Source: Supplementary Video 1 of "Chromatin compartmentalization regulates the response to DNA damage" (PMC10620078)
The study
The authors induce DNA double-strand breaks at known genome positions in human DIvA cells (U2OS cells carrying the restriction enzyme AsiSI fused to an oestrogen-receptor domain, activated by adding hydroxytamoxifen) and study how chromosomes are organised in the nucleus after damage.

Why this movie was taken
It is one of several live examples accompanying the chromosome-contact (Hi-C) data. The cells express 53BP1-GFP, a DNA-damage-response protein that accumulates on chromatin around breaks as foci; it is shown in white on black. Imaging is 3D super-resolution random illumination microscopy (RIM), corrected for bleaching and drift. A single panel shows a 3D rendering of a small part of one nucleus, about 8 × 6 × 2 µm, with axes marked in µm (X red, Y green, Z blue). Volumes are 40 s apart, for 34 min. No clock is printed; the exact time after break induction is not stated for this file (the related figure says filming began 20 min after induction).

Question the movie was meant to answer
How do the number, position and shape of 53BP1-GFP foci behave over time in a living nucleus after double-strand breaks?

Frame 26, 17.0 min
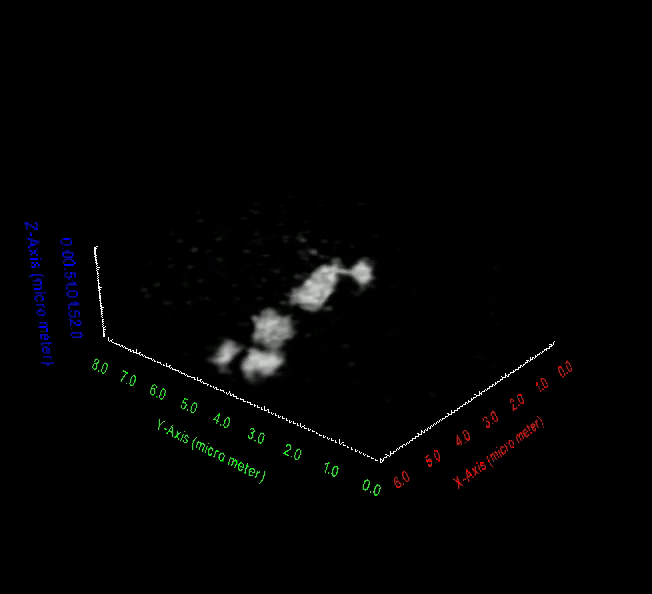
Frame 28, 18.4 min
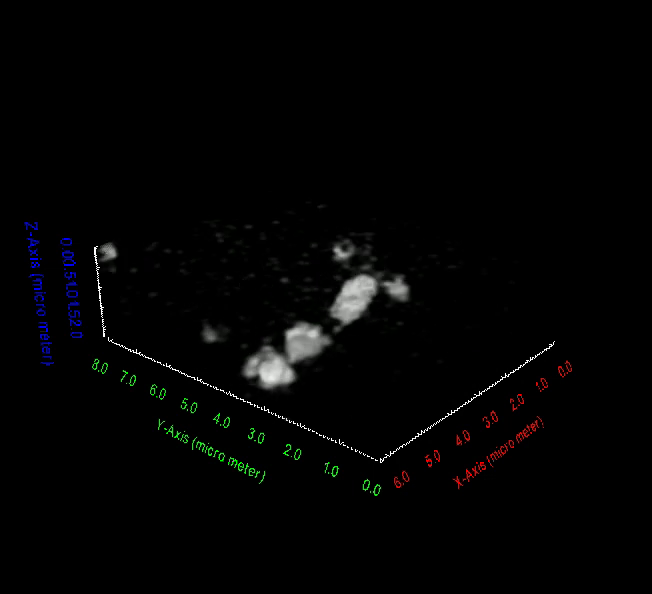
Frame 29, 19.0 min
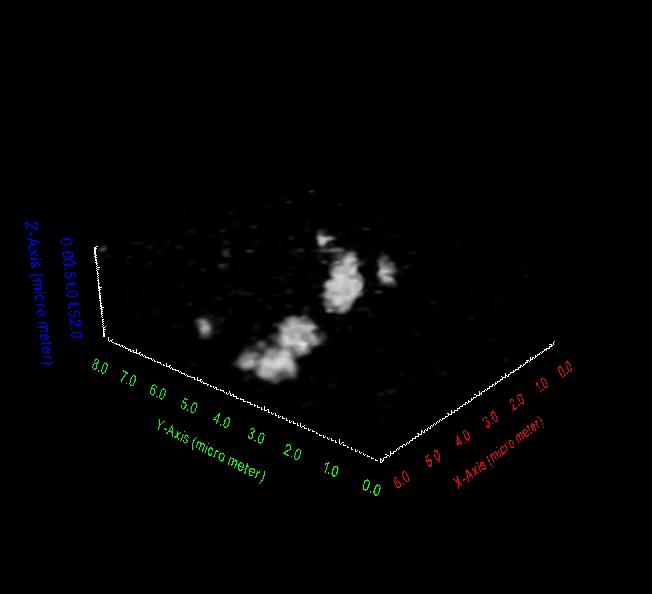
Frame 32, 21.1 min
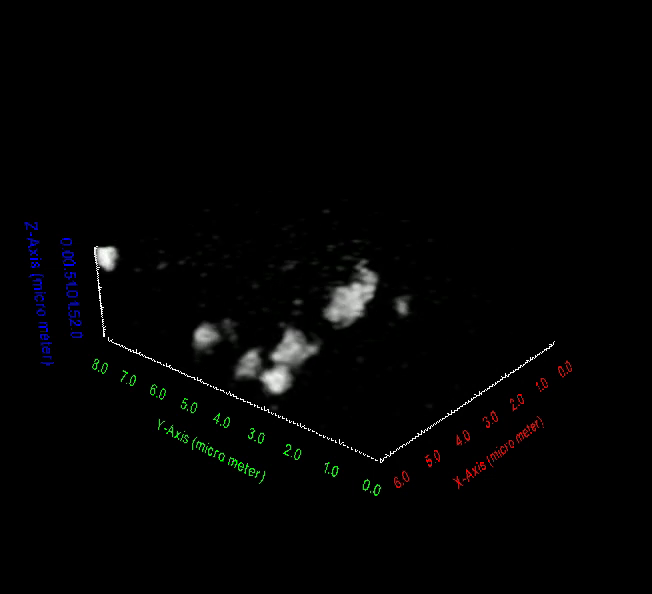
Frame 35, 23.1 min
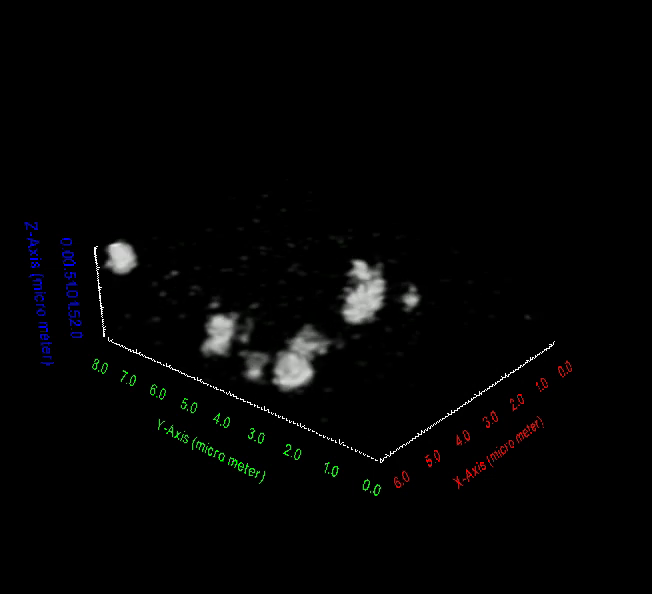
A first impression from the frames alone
A bridge recurs between the same two bodies, breaks several times, then thickens into a limb. Seen: a thin straight strand spans the gap at 17.0 min and is lost afterwards. A bridge is back at 29.2 min and absent at 29.9; a narrow seam separates the two at 30.6 and a gap at 31.3; a bridge returns at 32.0 and is a thick limb by 32.6–34.0 min. Recurrence between the same partners suggests a persisting chromatin link (same chromosome, or loop anchors) that is only intermittently coated by 53BP1 or intermittently visible. The last episode suggests filling along a pre-existing fibre, a route to fusion different from surface collision.

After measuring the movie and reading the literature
Repair foci touch, part and finally join
In one pair of DNA-repair spots in one movie, a bright neck appeared in 4 of 24 measured frames before the two joined; necks form mainly when spots are close, so a hidden lasting thread between them is neither shown nor ruled out.

53BP1-GFP marks broad stretches of damaged chromatin. The question is whether a small focus and a larger neighbour are repeatedly joined by one lasting thread. The decisive tests cannot be run here: there is no DNA or locus label, and only one oblique rendering, not the volumes. What follows is one pair in one movie.

Seen: the recurrence is real in the rendered pixels. Taking the brightest continuous path between the cores, relative to the dimmer core, the pair is strongly linked in 4 of 24 measured frames, at 17.0, 29.2, 30.6 and 32.0 min, above nearby speckle. From 32.6 min the bodies are joined by a broad limb. Weaker links surround the first episode; the "breaks" at 29.9 and 31.3 min are drops to about 0.2, not to nothing; and the "seam" at 30.6 min counts as linked, nearly in contact. The small focus almost vanishes at 25.8-26.5 min, so its identity throughout is inferred.

Does it point to a hidden fibre? Distance is the main predictor: link strength falls as the gap opens (rho -0.84), and likewise for other pairs in all six movies. Supplementary Video 3 shows a similar touch, seam and rejoin, the one clear case by eye in five other movies.

Several measurements go the other way. At 10-13 px the pair is linked in only 2 of 6 frames, so gap does not decide the state. At 8-13 px it is linked in 3 of 7 frames against 0 of 14 for other pairs in this movie (p = 0.026), though 10 of 66 across movies (p = 0.10; post hoc, frames not independent). A few longer links occur elsewhere. In the last step the gap fills without visible shortening (tip distance 25 to 31 px). The gap measure is also partly circular.

My reading, inferred at about 70%, is intermittent contact of two irregular, mobile domains near the resolution limit (115 x 115 x 260 nm), followed by slow merging. An intermittently coated chromatin link is not excluded, and the neck-to-limb change is a single 40-s step that cannot separate the two.

The source paper reports slow, mostly non-round fusions and proposes bridging between 53BP1-decorated domains; recurrent necks are not in the passages, Fig. 2 or Extended Data Fig. 2 that I viewed. Reversible coalescence of break foci is known in yeast, and stretching 53BP1 foci in human cells. What is left as new is the frame-by-frame record of one pair. A labelled locus pair or DNA stain at intervals of seconds, read in the raw volumes, would settle the cause.

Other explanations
1. Persisting chromatin link intermittently coated by 53BP1 (about 18%, cause untested). For: strong link in 4 of 24 measured frames between apparently the same partners, weak signal in frames 24-28, 45 and 47, excess over other pairs within this movie, long links in three movies. Against: no DNA or locus label; 0-0.11 path signal in 10 of the 11 measured frames 29-43 (frame 37 is 0.24); near-loss of the small focus in frames 39-40; different apparent attachment sites; no significant excess across movies (p = 0.10). An uncoated fibre would be invisible, so it is not excluded. Its sub-case, filling along that fibre as a distinct fusion route, has one supporting 40-s step (frames 48-49), which contact of two irregular bodies could also give.

2. Reconstruction, rendering or projection effect creating or hiding necks (about 12%). For: single oblique rendering; RIM reconstruction, background-based bleaching correction and drift registration; rising speckle after frame 27 and scene dimming at frames 37 and 39-40. Against: links exceed local speckle in four separate frames and the join lasts through frames 49-51. An overlap along the view could still mimic single episodes.

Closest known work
Nearest: PMC10620078 (opened; source): same cells and movies, slow non-spherical fusion, chromatin-bridging model. Left as new: only the frame-by-frame record of one pair linking, weakening and relinking before it joins.
PMC6415866 (opened): yeast break foci (Ddc2/Rad51) coalesce and dissociate repeatedly; same reversibility, no super-resolved neck.
PMC12461648 (opened): live super-resolved 53BP1-EGFP foci in RPE1 stretch, collapse and change shape; cites frequent fusion and rare fission; no recurrent neck between a named pair in the passages read.
PMC5290537 (abstract opening only): pairing of 53BP1 foci.
PMC8613291 (abstract opening only): modelled chromatin network slowing nucleolar coalescence; analogy.

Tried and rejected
Single-threshold gap: circular, since a bridge changes the gap; replaced by opened cores, which reduce but do not remove this. First all-pair run returned nothing. Second gave implausible pair counts in boxed movies, probably because zeroed box lines cut foci, with weak gap dependence in Videos 3, 4 and 6; replaced by filling the lines. The rotated-contour null tests only background around the body. Neck-width series failed in frames 50-51, so no thickening rate is claimed. Faint arched signals in frames 31 and 42 were not counted: path levels 20-23 and 6 grey, below the local 99th percentile. Pixel gaps are not converted precisely.

